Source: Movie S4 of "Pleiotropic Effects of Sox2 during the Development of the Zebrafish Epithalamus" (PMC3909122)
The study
The authors lower Sox2 in zebrafish embryos by injecting a morpholino against sox2 (sox2-MO2 is their standard one), and examine the development of three parts of the dorsal diencephalon: the pineal, the parapineal organ and the habenulae.

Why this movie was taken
To follow the parapineal cells in live embryos rather than only in fixed, stained ones. All embryos carry Tg(foxd3:GFP), which marks both pineal and parapineal cells (shown in white on black). There are four panels, one embryo each: an uninjected-type control at top left, labelled control, and three sox2 morphants. The word after "sox2MO" in each label is the authors' sorting category for that embryo. Live anaesthetised embryos in agarose were imaged by confocal microscopy at 28.5°C, from 30 to 90 hours post fertilization, one image every 40 min; the file has more frames than this implies, so some are repeats. No clock is printed. Each panel has a scale bar, length not stated.

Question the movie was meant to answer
How do the GFP-labelled cells behave and where do they end up over time, in control and sox2 morphant embryos?

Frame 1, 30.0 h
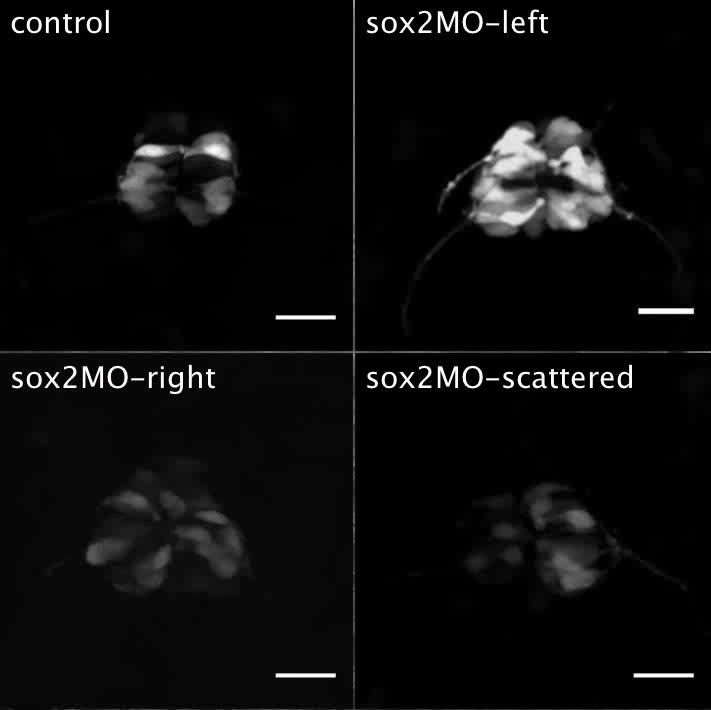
The pineal complex sits at the roof of the diencephalon, and foxd3:GFP labels both its pineal cells and the parapineal cells that arise from its anterior part. In normal zebrafish, other work shows that parapineal precursors gather near the midline from about this stage, then migrate as a compact group, usually leftward. Fgf8 promotes this migration and left-sided Nodal signalling biases its direction. The parapineal then innervates the left habenula and promotes its left-type character. Lowering Sox2 tests whether these cells still stay together and choose a side.

At 30 h the cells of all four embryos still form one midline complex, with no separate parapineal group on either side. Many cells are elongated and converge on a dark centre, clearest in the sox2MO-right embryo, as expected of an epithelium arranged around a small lumen. Differentiation has begun: thin processes leave the flanks, most clearly in the sox2MO-left embryo, and are probably axons of pineal projection neurons. The later categories are therefore not yet expressed as displaced cell groups. GFP marks pineal and parapineal alike, so only position and later separation can identify parapineal cells. Brightness differences between embryos cannot be read as cell number or Sox2 level.

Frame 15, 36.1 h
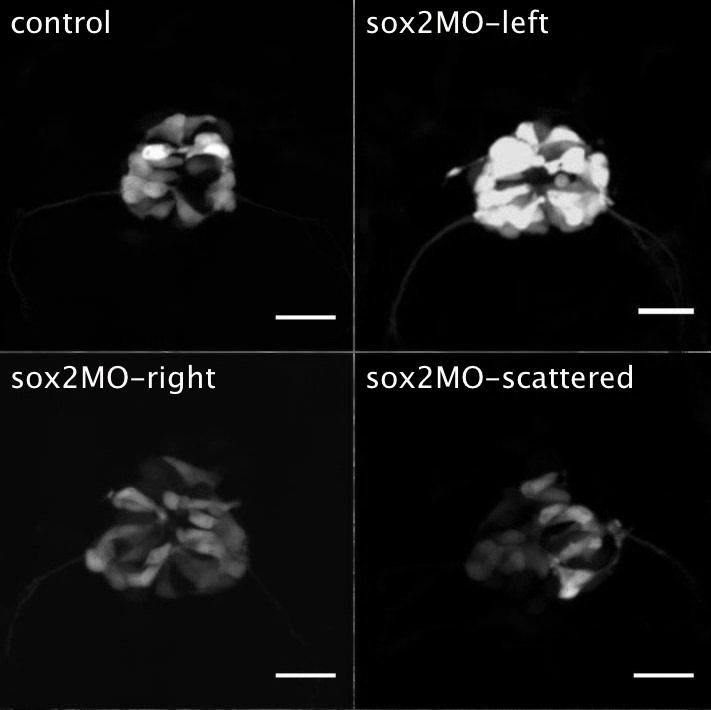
The pineal complex is still maturing as one midline organ, and no embryo has yet sent a separate parapineal group to either side. In the control, labelled cells become clearer along the presumed anterior edge, where parapineal precursors are expected. They could be newly expressing the transgene or moving into view, and GFP alone cannot identify them. The sox2MO-scattered embryo also gains elongated cells at this edge, but they still adjoin the complex, so this is not yet scattering.

Neuronal wiring advances faster than migration. Control axons curve farther around the brain, processes become visible on both sides of the sox2MO-right embryo, and a second fibre joins the right-hand tract of the sox2MO-left embryo. That embryo's anterior-left process instead shortens to a swollen tip, probably a retracting neurite. Axon outgrowth therefore persists in these morphants.

In the sox2MO-left embryo, a rounded body appears beside the lumen from about 35 h and persists; it may be a rounded-up or extruded cell, but its fate is unclear.

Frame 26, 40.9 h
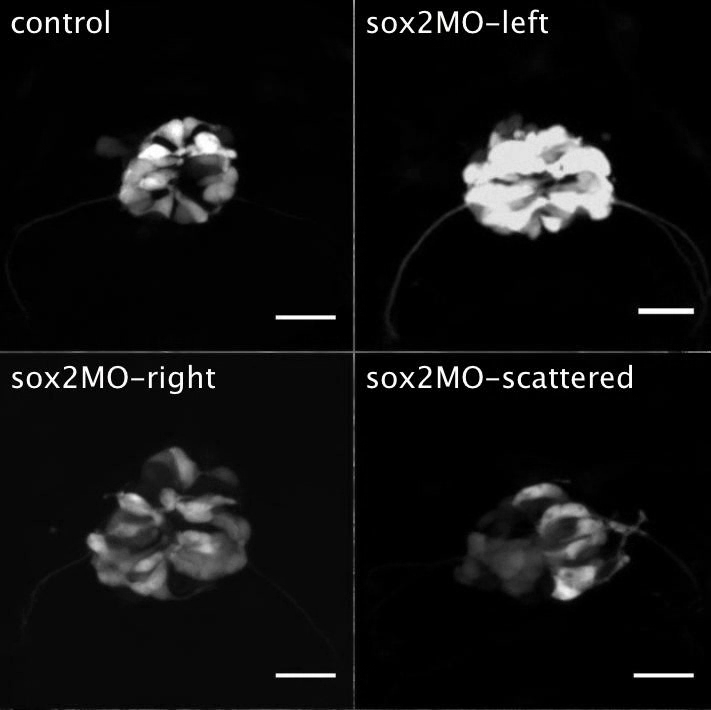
The parapineal lineage is probably beginning to separate from the pineal in the control. From about 37 h a dim group bulges from the pineal's left anterior edge and tapers outward, and by 40.9 h it stands almost clear of the pineal. Its position fits the normal leftward, collective migration. That migration is reported to begin around 30 h (PMC6677535), so these cells may have started earlier with too little GFP, or too deep, to detect.

The morphants lack such a clear group. In the sox2MO-left embryo, dim cells collect at the left anterior edge, while in the sox2MO-right embryo a dim cell appears to the right of the anterior cluster. Both are possible early parapineal cells, still close to the complex. The anterior cells of the sox2MO-scattered embryo form an arc without dispersing, but branched processes extend from its right flank.

In the sox2MO-left embryo, the swollen-tipped neurite is lost by about 38.7 h, supporting retraction, and the rounded body beside the lumen is no longer distinguishable after 37 h, its fate unknown. The main axon tracts persist.

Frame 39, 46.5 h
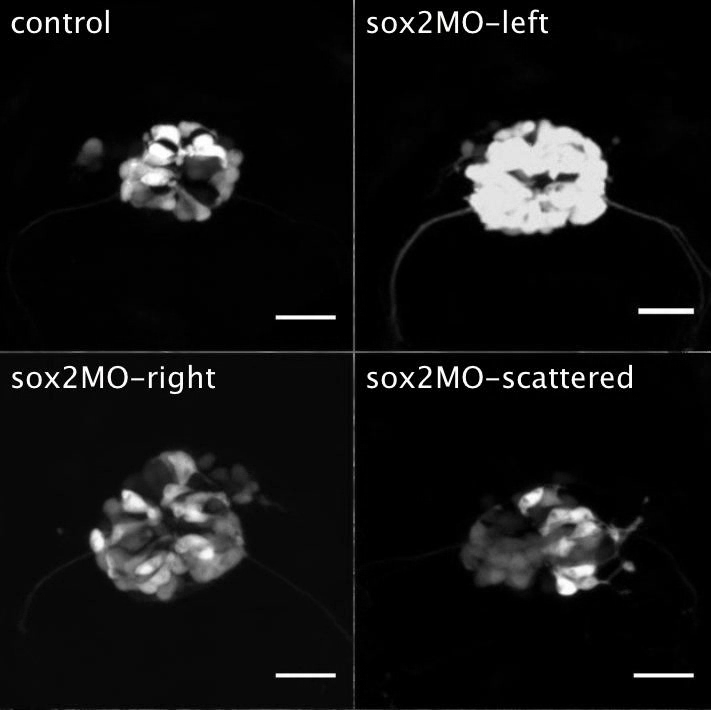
The parapineal lineage is now moving to one side in three embryos, though not equally cohesively. The control's group migrates farther left and slightly posteriorly, opening a clear gap from the pineal while staying compact and brightening. This displacement supports real collective migration, beyond the earlier alternative of late GFP detection.

In the sox2MO-right embryo, the single dim cell is joined from about 44 h by several rounded cells strung along the right anterior flank, and by 46.5 h a fine process points outward from them. These are probably parapineal cells leaving on the right; division, new GFP expression or emergence from deeper tissue could explain the added cells. In the sox2MO-left embryo, a few dim cells shift along the left flank from about 44 h and extend thin processes, still close to the pineal. Reduced Sox2 therefore does not abolish departure here, but these groups look looser than the control's.

The sox2MO-scattered embryo remodels its right-sided, swollen-tipped processes without clearly releasing cell bodies.

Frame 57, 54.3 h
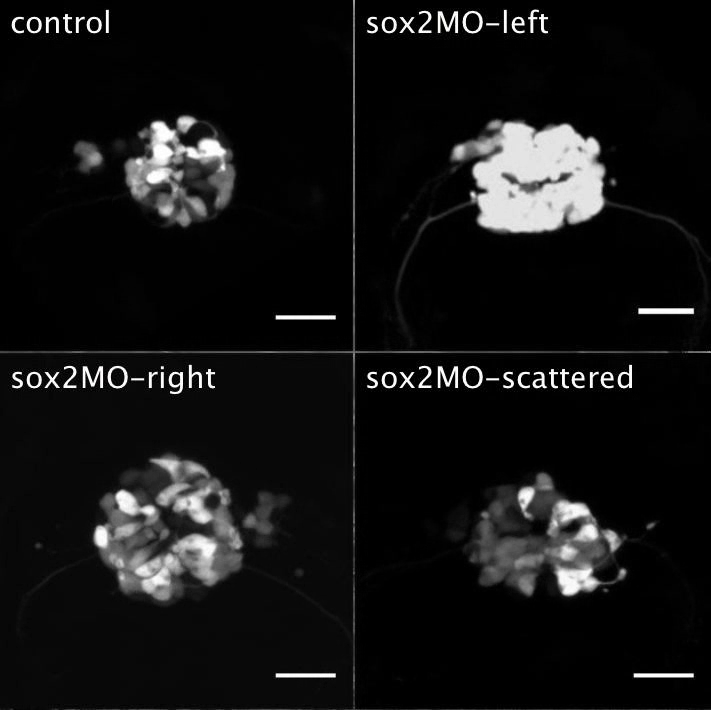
The parapineal cells of the sox2MO-right embryo now complete a mirror-image departure: the string along the right anterior flank moves laterally and posteriorly, gathers into a lobed cluster, and clears the pineal by about 53 h. Lowered Sox2 therefore still permits collective migration, here to the abnormal side. One cell is lost on the way. A bright cell at the cluster's posterior end rounds up apart from it at about 51 h, breaks into speckled fragments by 52.2 h, and leaves small bodies that move off and fade, probably an apoptotic cell being cleared.

The control's group has nearly stopped advancing and resolves into several tightly joined cells, suggesting it is settling beside the left habenula. Fine processes leave its outer side, probably early neurites; wild-type parapineal projections are reported by 50 h (PMC6677535). A dimmer cell appears between the group and the pineal, perhaps a late-joining parapineal cell.

In the sox2MO-left embryo, parapineal cells brighten and elongate outward from about 50 h, yet remain attached to the pineal. Their processes lengthen posteriorly toward the left axon tract, probably early neurites, so differentiation proceeds without full separation.

In the sox2MO-scattered embryo, very dim cells appear beyond the left flank by about 53 h and a rounded cell protrudes at the anterior tip, while right-sided processes keep remodelling. These may be parapineal cells, but this is not yet clear dispersal.

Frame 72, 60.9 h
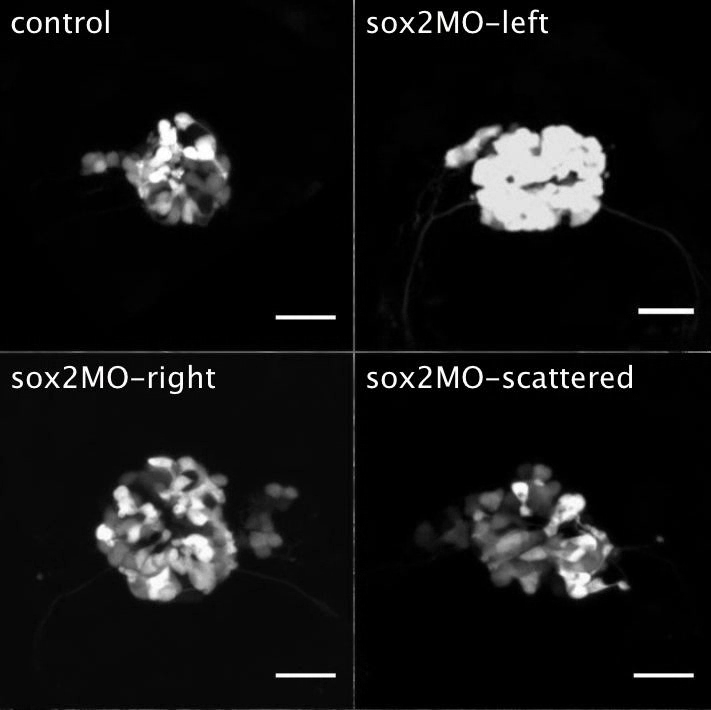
The sox2MO-scattered embryo now shows its left-sided cells more convincingly. The very dim bodies beyond the left flank brighten from about 57.8 h, and by 60.9 h several form a loose string reaching back to the pineal. They are probably parapineal cells raising GFP expression or emerging from deeper tissue. The rounded cell at the anterior tip gains a dimmer neighbour, so possible parapineal cells now lie at two sites, though scattering is still only suggested.

In the sox2MO-right embryo, the displaced cluster opens from about 58 h into an anterolateral pair and a posteromedial group, joined only by dim cells. This weakens the earlier reading of a gathered, cohesive cluster: lateral departure persists, but cohesion may not. A fine process extends laterally from the group from about 56 h, probably an early neurite.

The control's leading cells hold position while dimmer cells fill the gap behind them, probably late-joining parapineal cells forming a trailing chain. The sox2MO-left group instead tightens into an elongated cluster, its outer end shifting slightly posterolaterally while its anterior base stays close to the pineal.

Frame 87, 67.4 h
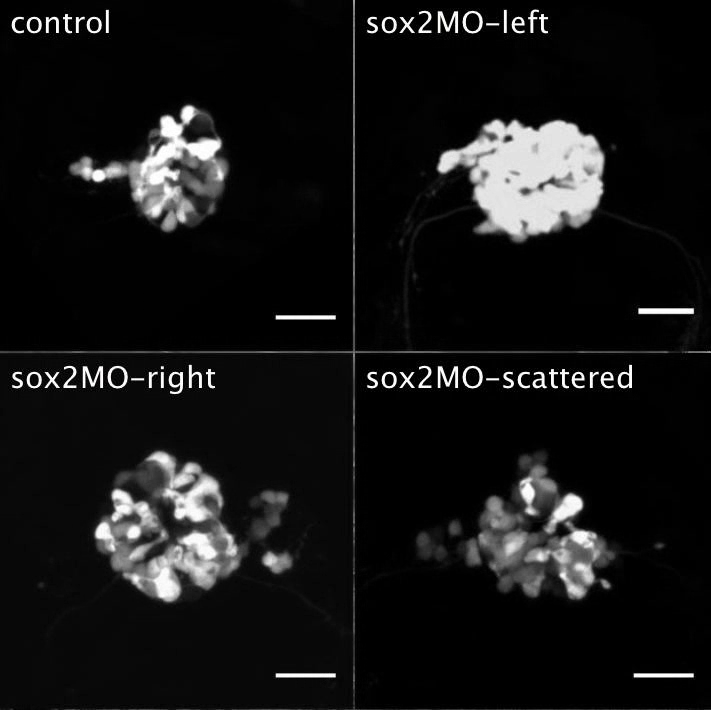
The sox2MO-right cells stay displaced but regroup. A bright posterior pair draws apart from a dimmer anterior group by about 65 h, supporting reduced cohesion, while fine branches lateral to them lengthen, probably neurites. From about 62 h dim cells also form a bridge between the anterior group and the pineal's right flank. They may be late-joining cells trailing behind the first ones, newly labelled cells, or cells slipping back.

In the control, the leaders pull slightly ahead of the trailing chain at about 64–66 h. The chain's front cell brightens, probably raising GFP expression, and points toward them, and by 67.4 h it has rejoined them, as if a follower were catching up.

The sox2MO-scattered embryo now fits its category better. Its loose left-sided string breaks up, leaving a dim clump and a separate cell beyond a gap from the pineal, while a few dim cells push out at the anterior tip. These probable parapineal cells thus occupy separate sites, as if cohesion or a shared directional cue were weakened. A swollen-tipped process on the right flank shortens toward the pineal, suggesting partial retraction.

The sox2MO-left cluster barely advances. Rounded cells appear at its base from about 65 h, narrowing the gap to the pineal, perhaps late-joining parapineal cells. Its posterior processes become clearer, so neurite growth continues without full separation.

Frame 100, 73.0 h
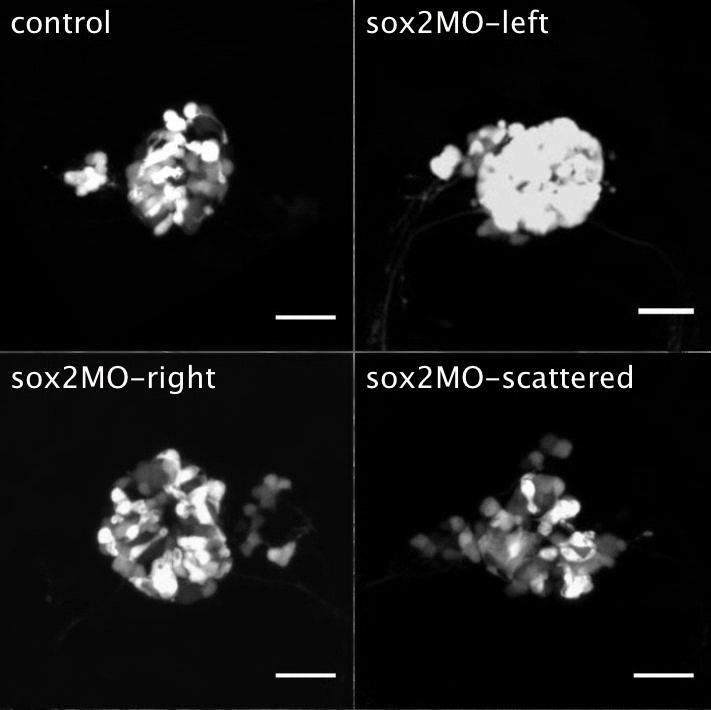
The control's parapineal cells finish gathering: the trailing chain shortens by 70.0 h and becomes a compact cluster clear of the pineal, which then holds position. This supports late-joining cells catching up with the leaders, although pineal cells also shift in that step, so a change of tilt may exaggerate its speed. Fine processes around the cluster are probably neurites.

The sox2MO-right cells free themselves in a similar way: the bridge to the pineal is strongest near 69 h and gone by 73 h. They end in an open arc rather than one cluster, however, with branching neurite-like processes laterally. Letting go of the pineal thus persists here while compaction fails.

The sox2MO-left group only partly separates. By 71.3 h its outer cells have rounded into a bright cluster, while dimmer cells still link it to the pineal, and its posterior processes form a fuller, branched bundle. From about 67 h two dimmer cells also bulge from the pineal's posterior edge; whether these are pineal or misplaced parapineal cells is unknown.

In the sox2MO-scattered embryo, anterior cells move farther from the pineal by 73.0 h, rounded cells crowd its right flank, and a very dim body appears just beyond it from about 71 h. Its left-sided string is again nearly continuous, so its earlier breakup was not lasting, but the probable parapineal cells still share no single destination.

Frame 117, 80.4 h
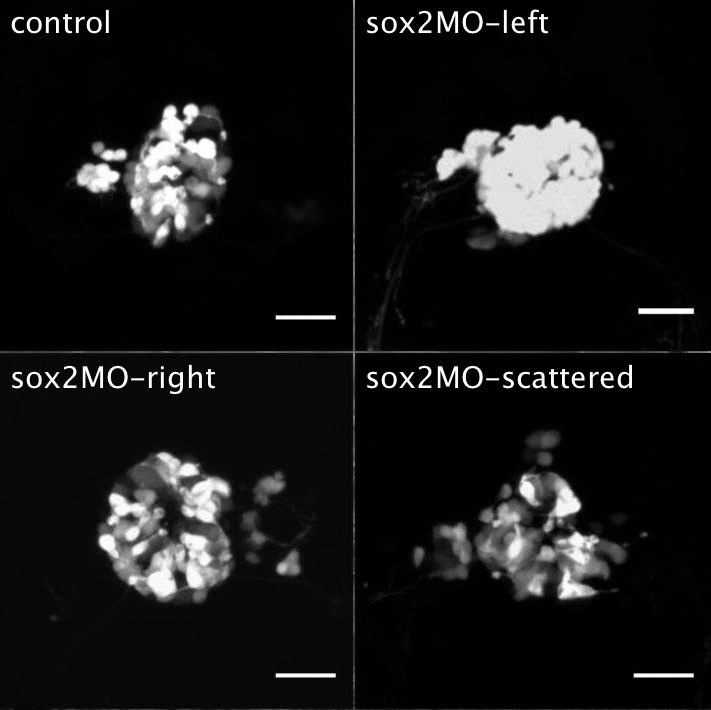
The control's parapineal cells are rearranging within their group rather than migrating farther. By 77.8 h they resolve into a tight, rounded cluster and a short row of cells on its anteromedial side. The group also sits closer to the pineal than at 73 h, so the earlier wide gap was not final; growth of the surrounding habenular tissue or a slight tilt could explain this better than active return.

In the sox2MO-left embryo, cells between the outer cluster and the pineal brighten, probably through rising GFP expression, and by 79–80 h join both in a continuous chain. Separation has stalled, though the posterior neurite bundle persists. The two dim cells at the pineal's posterior edge now stand out clearly.

The sox2MO-right cells remain displaced in several subgroups, with the posterior cells shifting slightly posterolaterally. A branching process runs outward from the medial cells past the posterior ones, so neurite formation continues without regrouping.

The sox2MO-scattered embryo's left string draws into a clump clear of the pineal by 80.4 h, with one cell apart, while its anterior cells stay detached. Two dim bodies now also lie beyond its right anterior flank, so labelled cells occupy a third site. Local cohesion therefore survives without a common destination. A posterior-right cell also extends a pointed process from about 78 h.

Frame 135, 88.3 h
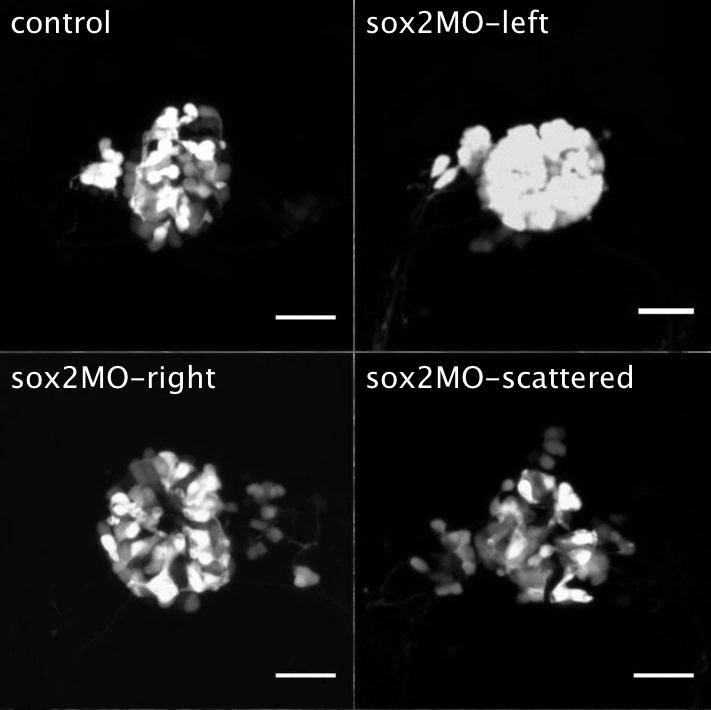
The parapineal cells are now refining local groupings, with no new choice of side. In the control, the anteromedial row touches the rounded cluster by about 83 h and its last separate cell, the most anterior, joins by 88.3 h, making one group with fine lateral processes, probably neurites; cohesion is restored without further migration.

The sox2MO-left chain thins without breaking. From about 85 h its outer cluster resolves into two elongated cells, the inner one still touching the rounded group against the pineal, so separation stays incomplete. Its posterior neurites look fainter, but that embryo's right pineal tract faded earlier, so falling GFP or greater depth could explain this as well as retraction.

In the sox2MO-right embryo, the posterior cell edges farther posterolaterally while the others resolve into small clumps. By about 84 h a thin stalk joins its apex to the branched process that comes from the medial cells, and the stalk lengthens as the cell moves away. Cells that have drifted apart thus probably still send neurites into one shared bundle, consistent with differentiation despite poor cohesion.

The sox2MO-scattered embryo's left clump loosens into several cells, weakening the case for lasting local cohesion, while its anterior cells form a detached string and the dim cells on the right brighten. The posterior-right cell's pointed process shortens from about 82 h, so it was transient.

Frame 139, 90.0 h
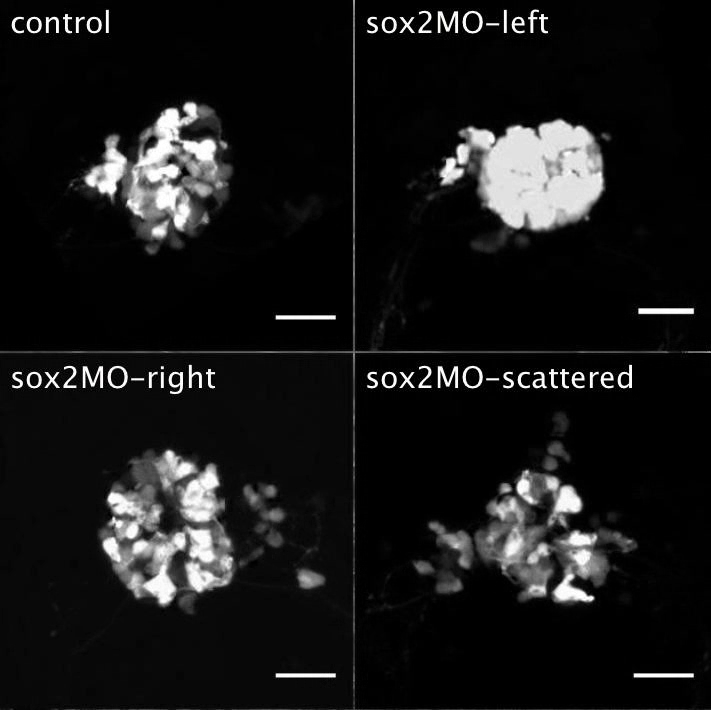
The parapineal cells end the movie with no new choice of side. The last image is sharper in all four embryos, so the finer clumping it shows cannot be read as a new loss of cohesion. In the sox2MO-left embryo, an outer pair, a linking cell and the group at the pineal still form a short curved chain, so separation remains incomplete. The control group sits close to the pineal as one lobed group on the left, with its lateral processes kept.

In the sox2MO-right embryo, the posterior cell tapers outward, away from the small clumps but still joined to the branched process by its thin stalk. In the sox2MO-scattered embryo, the farthest cell of the anterior string dims and stands off, the left cells remain a separate loose group, and dim cells persist on the right.

Lowered Sox2 therefore spares departure and process outgrowth in these embryos, while side and cohesion vary. Sox2 could act within parapineal cells or through surrounding Fgf or Nodal cues; single embryos cannot distinguish these or give frequencies.

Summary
The parapineal forms when cells leave the anterior pineal complex, normally as a leftward group guided by Fgf and Nodal cues, as other work shows. At 30 h all four embryos have one midline complex, and axons are already growing. In the control, a dim group emerges from the left anterior edge from about 37 h, has moved clear by 46.5 h and then nearly stops. Trailing cells bridge the gap by 60.9 h and gather into one cluster by 70–73 h, which later rearranges closer to the pineal.

In sox2MO-left, parapineal cells shift left from about 44 h but stay linked to the pineal until 90 h by a chain that thins and refills. In sox2MO-right, they leave from about 44 h on the right, lose one cell to probable death at 52 h, clear the pineal by 53 h, and split into subgroups from 58 h. In sox2MO-scattered, probable parapineal cells appear on the left at 53–61 h and beyond the anterior tip by 73 h, with dim labelled cells also beyond the right flank from 71–80 h.

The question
Partly answered. In the control, labelled cells migrate left as a group and remain beside the pineal (46.5–90.0 h). With Sox2 lowered, labelled cells still leave, but their destinations differ: left with incomplete separation, right in loose subgroups, or left, anterior and right at once (60.9, 80.4 and 90.0 h). Departure and process outgrowth therefore persist in these embryos, while side and cohesion vary.

The morphants were chosen by category and each is one embryo, so frequencies and causation cannot be judged. GFP does not distinguish parapineal from pineal cells, habenulae are unlabelled, and changing GFP level, depth or tilt can mimic cell arrival or movement. This matters most for the very dim right-sided cells of sox2MO-scattered and two dim cells at the posterior pineal edge in sox2MO-left (from 67 h).

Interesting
First, the parapineal seems to assemble in waves: control leaders pause while a trailing chain catches up (54–70 h), and in sox2MO-right a similar bridge to the pineal forms from 62 h and is gone by 73 h. Following may thus survive lowered Sox2 even when compaction fails. Leaders might recruit followers, or later cells might simply switch on GFP. I am moderately sure of the sequence, less of its cause. Photoconverting leaders and tracking nuclei would test it.

Second, the sox2MO-right cells gather by 54.3 h but separate from 58 h, after choosing a side. Cohesion may need maintenance distinct from directional guidance, or the loss of a cell at the cluster's posterior end at 52 h may have disturbed it. I am fairly sure of the separation and the fragmentation, unsure that Sox2 causes either. Sox2 mutants, mosaic transplants, and imaging of adhesion and cell-death reporters could test this.

Third, neurite-like processes grow from displaced cells that are still attached (sox2MO-left, 46–80 h) or poorly grouped (sox2MO-right, 56–90 h), where cells that drift apart seem to share one bundle (84–90 h). Neuronal differentiation may not require complete separation or compaction. I am moderately sure, because some fibres could be pineal. Single-cell membrane labelling with parapineal and habenular markers would show their origin and targets.

